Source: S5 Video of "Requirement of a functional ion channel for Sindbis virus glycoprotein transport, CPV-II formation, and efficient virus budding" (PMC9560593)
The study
Sindbis virus is an enveloped alphavirus. Its small membrane protein 6K is thought to form ion channels. The authors delete 6K, replace it with ion channels from other viruses, or tag it, and study the transport of viral envelope proteins and virus assembly in cultured cells.

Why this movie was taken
It is one of a set of live confocal movies made to locate 6K, each pairing it with a different marker. BHK-15 (baby hamster kidney) cells were transfected with a plasmid for the viral structural proteins in which the envelope glycoprotein E2 carries mCherry (red; the plasmid's own 6K is untagged), and infected with Sindbis virus whose 6K carries the fluorescent tag miniSOG (green). Yellow means red and green overlap. Single panel, 60x oil objective, imaged at 12 h after infection. The printed clock runs from 7.349 to 287.438 s over 272 frames, about 1 s apart. Scale bar 10 µm.

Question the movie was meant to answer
Where are 6K and E2 in the living cell, how do they move, and to what extent are they found in the same places?

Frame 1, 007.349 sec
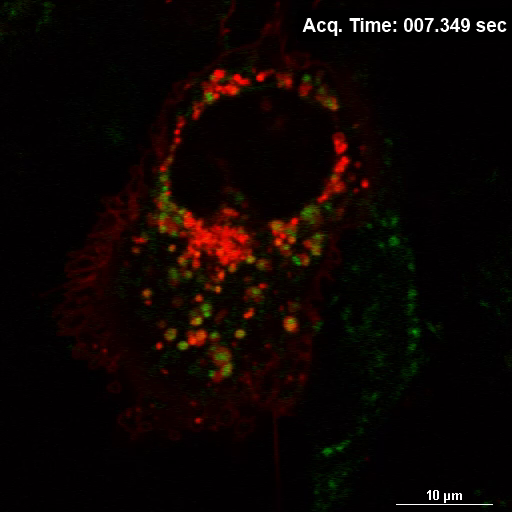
The central BHK cell is making Sindbis envelope protein and moving it through its secretory pathway. In alphaviruses generally, the structural polyprotein is cut into capsid, pE2, 6K and E1. The pE2 and E1 proteins pair in the ER, travel through the Golgi, where furin matures pE2 to E2, and reach the plasma membrane, where nucleocapsids bud. 6K is a small membrane protein thought to form ion channels; the movie asks whether it travels with E2.

At 12 h, E2-mCherry is densest in a cluster against one side of the nucleus, probably Golgi/trans-Golgi, and in puncta around the nuclear rim. It also faintly outlines the cell's ruffled edge and thin processes, so some E2 has already reached the surface. 6K-miniSOG sits mainly in puncta beside the nucleus and in round cytoplasmic carriers, many of which also hold E2. The juxtanuclear cluster is dominated by E2, and 6K is not evident at the surface. These carriers could be transport vesicles, virus-induced vacuoles or endolysosomes.

The neighbouring cell shows 6K signal almost without E2-mCherry, as expected if infected but not transfected, although weak flavin autofluorescence could contribute. Because the plasmid's 6K and the virus's E2 are untagged, a single-label spot does not prove the partner is absent.

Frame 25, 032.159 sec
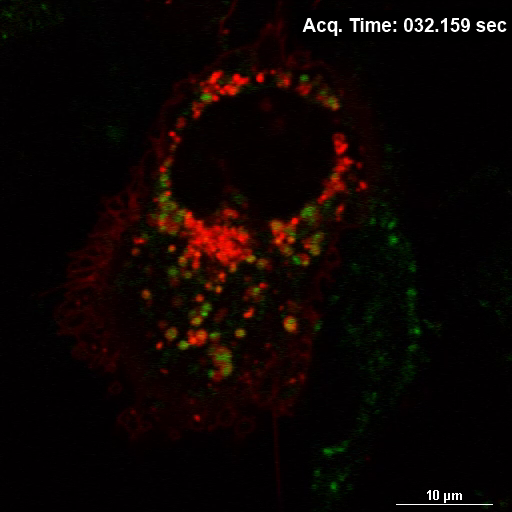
The cell is holding most of its E2 and 6K in slow, confined compartments, with only a few small E2 elements rearranging. Over 25 s the large round carriers beyond the juxtanuclear cluster barely shift, and those carrying both E2-mCherry and 6K-miniSOG keep both labels. This persistence argues against chance crossings of separate vesicles and favours shared or tightly attached compartments. Motor-driven vesicles in other cells often run at about 1 µm/s, so these carriers are probably tethered or pausing; their stillness would also suit vacuoles or endolysosomes.

The mobile minority is mostly E2-rich. A small elongated E2 element in the cytoplasm beside the nucleus brightens in place over about 10 s, from roughly 12 to 24 s, and remains, without evident 6K. Because it brightens gradually rather than travelling in, it more probably rose into the focal plane than arrived along it; it may be a transport carrier. Along the opposite nuclear rim, the chain of E2 puncta loosens and regroups. The E2 cluster and the E2-lined surface ruffles stay largely in place, so no bulk export is visible on this timescale.

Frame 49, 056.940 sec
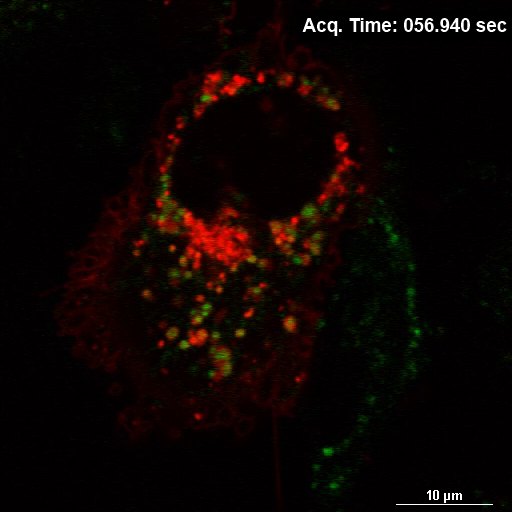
The cell continues to hold 6K and E2 in confined compartments, while E2-rich membranes around the nucleus reshuffle locally. The large carriers with both labels, including the one near the cell's side and the clump deepest in the cytoplasm, have now kept their positions and their mixture for about 50 s, strengthening the case for tethered or slow compartments that share both proteins.

On the nuclear rim, a dense E2 clump loosens into knobbed, branching pieces, while a hollow-topped E2 body beside it keeps its shape. Just outside the rim, an E2 punctum shifts by about 0.4 µm and loses over a third of its brightness. Such short moves suggest jostling, brief tethering or local fission and fusion rather than sustained motor-driven runs, though tilting or leaving the focal plane would look similar. The main E2 cluster does not visibly empty, so any exchange with these carriers is small, balanced or unresolved here.

At the surface, a loop of E2-bearing membrane beyond the nucleus becomes clearer, probably a ruffle reshaping, still without evident 6K.

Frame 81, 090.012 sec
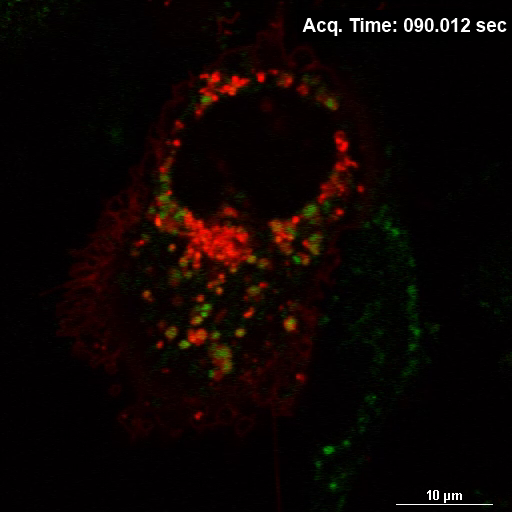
The cell still keeps most of its 6K and E2 in place, now over about 80 s. The large carriers with both labels in the deep cytoplasm and near the cell's side hardly move and keep their mixed content. This suits anchored or crowded compartments better than vesicles on sustained runs, but does not distinguish secretory storage from virus-induced vacuoles or endolysosomes.

E2 membranes at the nuclear rim remain the more restless population. On the side away from the main cluster, a compact E2 clump gradually opens into a branched group of puncta, with an adjacent 6K-bearing spot staying put. This probably reflects small Golgi-like elements or vesicles jostling apart; fission is possible but unresolved. The main E2 cluster keeps its outline and stays E2-dominated, with 6K richer in the groups flanking it.

In the neighbouring cell, 6K-miniSOG puncta shift slightly along its edge without E2-mCherry, so some 6K-signal compartments are also mobile there, though autofluorescent organelles could do the same.

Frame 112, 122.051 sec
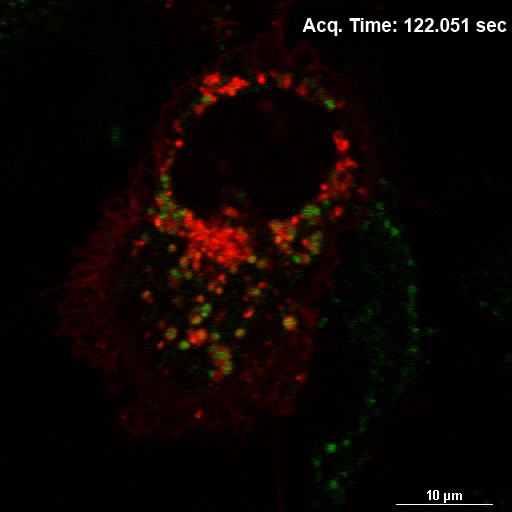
The cell pulls an E2-bearing membrane inward, the first sustained run in this movie. At about 109 s a faint E2 strand appears beside a group of double-labelled carriers deep in the cytoplasm and lengthens toward the juxtanuclear cluster. Its leading end covers about 5 µm in roughly 6 s, near 0.8 µm/s, then slows; its rear end lets go of the carrier side around 119 s, and by 122 s only a short element is left close to the cluster. That speed and directed path suit a tubular carrier drawn by a motor along a microtubule, probably toward Golgi/trans-Golgi, as in endosome-to-Golgi retrieval. No 6K is evident travelling with it, and the carriers beside it stay where they are, so its origin from one of them is a guess.

Elsewhere most 6K and E2 stays in place. On the rim away from the main cluster, a small E2 punctum appears next to a 6K-rich spot about halfway through the interval and stays unmerged; the spot itself looks less mixed than before, so an E2 element may have separated from it, or arrived from another focal plane. Along the rim, a loose E2 group opens into a ring around a dimmer centre, which suggests a curved Golgi-like element or a vacuole with E2 in its membrane. The branched E2 clump partly draws together again, which favours reversible jostling over fission.

The large double-labelled carriers have stayed nearly still and mixed for almost 115 s. 6K remains undetected along the surface ruffles.

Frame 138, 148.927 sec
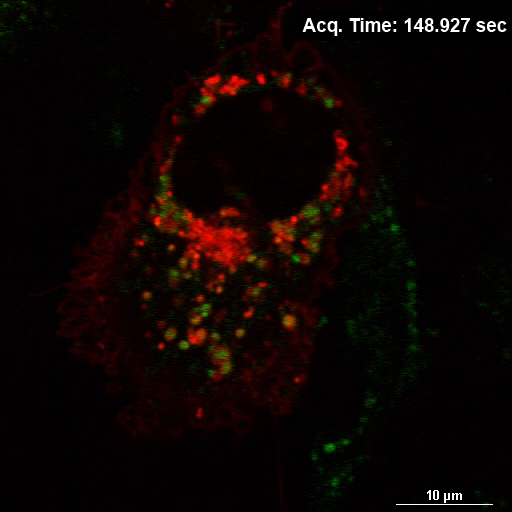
The cell completes the inward E2 run and goes on remodelling E2 membranes beside the nucleus. The short remnant of the strand rounds up within about 4 s into a bright punctum below the main cluster, then edges into the cluster's margin until it is no longer separate by about 140 s. This is what delivery of a carrier to the Golgi/trans-Golgi region would look like, although docking without fusion, or overlap in the focal plane, would look the same.

The E2 ring on the nuclear rim has lost its dim centre and become a few short, elongated strands. This weakens the earlier idea of a stable, swollen vacuole and better suits tubules or small Golgi-like elements shifting against one another, although a tilting ring could look similar. In the nuclear indentation beside the main cluster, a small E2 body lengthens into a short bar, probably a membrane element stretching or turning into the focal plane.

The E2 punctum that appeared beside the 6K-rich rim spot is still next to it, unmerged, so the two look like neighbouring compartments, perhaps tethered. The large carriers with both labels have now stayed mixed and nearly still for about 140 s. The surface ruffles reshape slightly, still with E2 but no evident 6K.

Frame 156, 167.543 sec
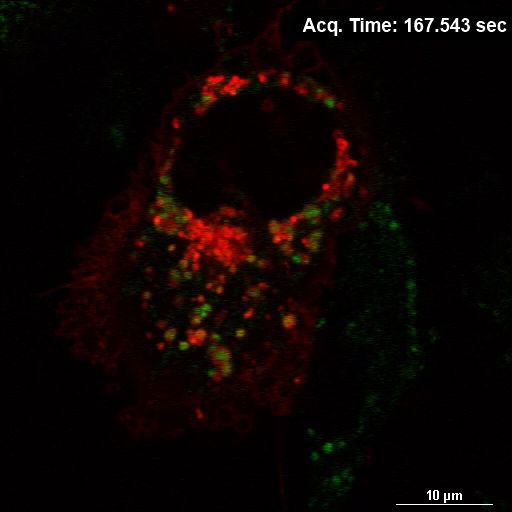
The cell is again making only short-range changes to E2 membranes around the nucleus. In the nuclear indentation, the short E2 bar dims and loses its clear gap from the main cluster within about 10 s, ending as a diffuse patch along the cluster's edge. It may be rejoining the cluster, but slipping out of focus fits equally well; either way, its lengthening did not lead to a visible departure.

On the rim, one of the E2 strands gains 6K signal: at its tip, 6K-miniSOG roughly doubles or triples between about 150 and 160 s and the spot then stays mixed. A 6K-bearing compartment may have docked there or come into focus; import into the strand itself is possible but not shown. In the mixed group flanking the cluster, a small E2 punctum continues to sit against a 6K-rich body, so E2-rich and 6K-rich compartments lie side by side as well as share contents. Contact alone does not show exchange.

The strands persist, dimmer but without re-forming a ring, which supports tubules or small Golgi-like elements. The large carriers keep both labels and their positions after almost 160 s, and 6K is still not evident at the surface ruffles.

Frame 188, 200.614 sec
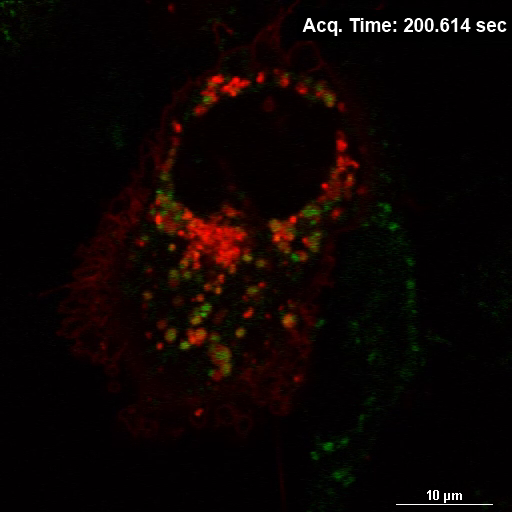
The cell is again keeping most 6K and E2 in place while the mix of labels shifts locally at the nuclear rim. The 6K-rich spot on the side away from the main cluster stays mostly 6K for about 20 s. Over the next 10 s E2-mCherry there rises by about half while 6K-miniSOG falls by nearly half, with only a slight shift. The small E2 punctum beside it remains separate but dimmer, so there was no obvious whole-punctum fusion. Because 6K falls as E2 rises, an E2 membrane sliding over or displacing the 6K compartment fits better than E2 simply being added to it, though a change of focus could do the same. This also weakens the earlier idea that E2 had lastingly separated from this spot.

Along the adjacent rim, the E2 strands resolve into a compact body and a short, curved extension that stays attached, consistent with a flexible tubule that has not visibly released a carrier.

The large carriers have kept both labels almost in place for about 193 s. The surface ruffles still carry E2 without evident 6K.

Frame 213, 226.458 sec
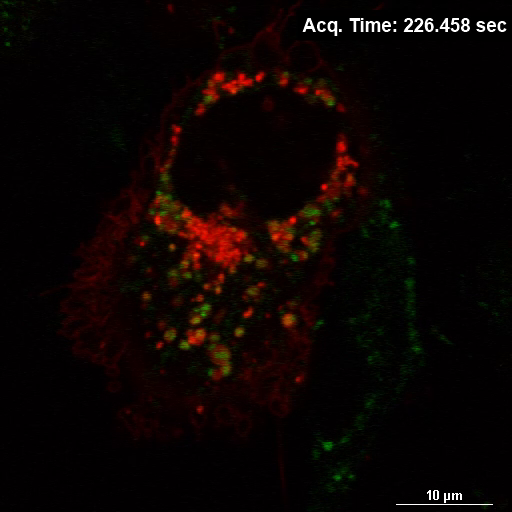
The cell keeps E2-rich and 6K-rich membranes pressed together at the nuclear rim, where their overlap proves reversible. On the side away from the main cluster, the spot that had gained E2-mCherry stays mixed for about 13 s, then resolves by the end into a short E2-rich body beside a 6K-rich spot. This weakens the idea that E2 had entered that compartment for good; a neighbouring E2 membrane sliding over it, in or out of focus, or brief contact fits better.

Along another stretch of rim, a thin E2 strand below a single punctum becomes more distinct, and a second punctum shows next to the first. It may be a tubule with material gathering along it, or a row of unresolved vesicles. The curved E2 extension lengthens slightly but still releases no visible carrier.

The large carriers have kept both labels nearly in place for about 219 s, and the surface ruffles still show E2 without evident 6K.

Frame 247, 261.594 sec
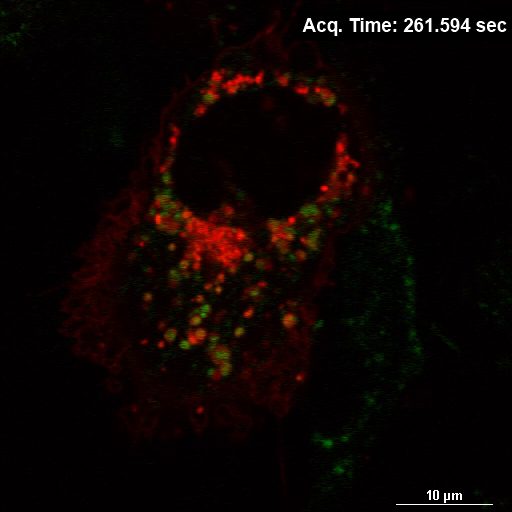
The cell is still remodelling E2 membranes in place, while the large carriers keep both labels and almost the same positions after about 254 s. On the rim away from the main cluster, adjacent E2 puncta draw into an almost continuous, uneven chain, suggesting short tubules or vesicles lining up rather than dispersing. Nearby, the 6K-rich spot beside the short E2 body again gains E2-mCherry overlap toward the end. This renewed mixing fits repeated contact or sliding better than steady delivery of E2, though focus could contribute.

6K shows its clearest change at the close. In the group flanking the cluster, a bright spot that has been almost pure 6K and nearly stationary since the start begins to fade, losing about a third of its signal in the last 6 s while its neighbours stay visible. Local loss of a compartment, or its departure from the focal plane, fits better than general bleaching.

The curved E2 extension remains attached, next to a small E2 loop with a dim centre; it has not visibly released a carrier. In the nuclear indentation, the diffuse E2 patch becomes a compact body against the main cluster, so its earlier fading was not lasting absorption. The cluster keeps its outline and most of its E2, and the surface ruffles still show E2 without evident 6K.

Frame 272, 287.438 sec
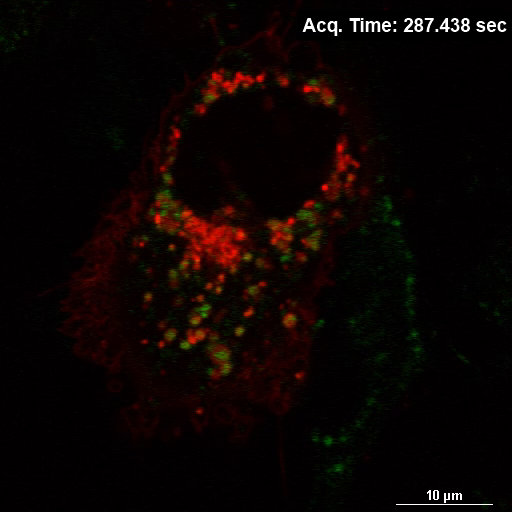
The cell ends the sequence with most of its 6K and E2 still confined. Most large carriers have shifted by no more than about 0.25 µm in 280 s, the one near the cell's side by about 0.4 µm, and they keep both labels, so shared or tightly attached compartments remain the best reading, though their identity is unresolved.

In the group flanking the cluster, the bright 6K spot that had begun to fade is gone by about 266 s, and over the last 10 s a 6K spot brightens about 0.8 µm away, below the group. It may be the same compartment returning to the focal plane, or another one. An E2 element also appears against a 6K-rich body in the first half of the interval and remains as a short bar. On the rim away from the main cluster, the E2 chain breaks back into distinct beads, so its continuity probably reflected vesicles or tubule swellings lining up, not stable fusion.

Beyond the neighbouring cell's edge, a thin rod of 6K-miniSOG-channel signal moves about 2 µm outward in 26 s, without E2-mCherry; it could lie in a thin process, and an autofluorescent mitochondrion is also possible.

The two proteins thus overlap only partly: they share cytoplasmic carriers and touch near the nucleus, but E2 dominates the cluster and lines the surface ruffles without evident 6K.

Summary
In alphaviruses generally, envelope proteins pass from ER through Golgi to the plasma membrane, where virus buds. At 12 h, the central BHK cell holds dense E2-mCherry in a juxtanuclear cluster, probably Golgi/trans-Golgi, and in puncta around the nucleus; fainter E2 lines surface ruffles and thin processes. 6K-miniSOG lies mainly in perinuclear puncta and round cytoplasmic carriers, many also holding E2.

From 7 to 287 s the large carriers shift by only about 0.1–0.4 µm and keep both labels, while perinuclear E2 membranes rearrange over about a micrometre. The exception is one E2 strand that appears among the carriers at about 109 s and runs some 6 µm inward, its front at about 0.8 µm/s, ending at the main cluster by about 124 s and no longer separate from it by about 140 s. On the rim, a clump branches by 90 s and an E2 group forms a ring by 122 s and strands by 149 s. Between about 190 and 226 s a 6K-rich spot gains E2 as its 6K signal falls, then reverses; mixing returns by 262 s. A long-stationary 6K spot beside the cluster fades between about 255 and 266 s. Apart from the inward run, these changes fit jostling and reversible contact, although focus could contribute. The cluster's E2 signal falls by about a fifth, slowly and without a visible outward burst; bleaching or focal drift could account for this, and no outward run is resolved.

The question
Partly answered. 6K and E2 share many cytoplasmic carriers, and these remain mixed throughout, so chance crossing of separate vesicles is unlikely. Overlap is incomplete: E2 dominates the juxtanuclear cluster and lines the surface without evident 6K, and E2-rich and 6K-rich spots lie side by side near the nucleus. Motion is mostly confined; the one clear long-range run carries E2 toward the nucleus, with no evident 6K.

The movie does not identify the compartments, prove molecular association, or show that 6K travels with E2 to the surface. Untagged partners, separate plasmid and viral expression, weak miniSOG signal, autofluorescence and a single focal plane limit any conclusion from missing overlap. In other work, an mCherry tag on E2 itself slowed transport to the surface and lowered the amount there (PMC4690852), so slow E2 export here may partly reflect the tag.

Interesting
1. The inward E2 run. It could be endosome-to-Golgi retrieval of E2, or an outlying Golgi tubule drawn back. The direction is clear; source and fusion at the cluster are not. Nocodazole or dynein inhibition, with endosome, retromer and TGN46 markers, would test it; tracking many such runs would show whether inward traffic is common.

2. Nearly static double-labelled carriers. They could be anchored virus-induced vacuoles, secretory storage or endolysosomes retaining tags. In the study's S1 and S2 videos, described as transfection alone, round E2 bodies also form, so infection may not be needed to make them. LAMP1 and TGN46 markers, and electron microscopy using miniSOG photo-oxidation, would separate these; lower light doses would test whether illumination slows them.

3. 6K signal without an ER network. In the study's ER-marker and dual-labelled-virus videos (S3, S6), 6K-miniSOG also fills a reticular network; in other alphaviruses 6K is mainly found in the ER (reviewed in PMC12197650). Here it is punctate, and the brightest puncta in the central cell are about as bright as the few brightest in the neighbour, where they line the edge. Low expression, redistribution, different imaging settings or autofluorescent organelles could explain this; confidence is low. Uninfected and untagged-virus controls at the same settings, and both tags in one viral genome with volume imaging, would decide.

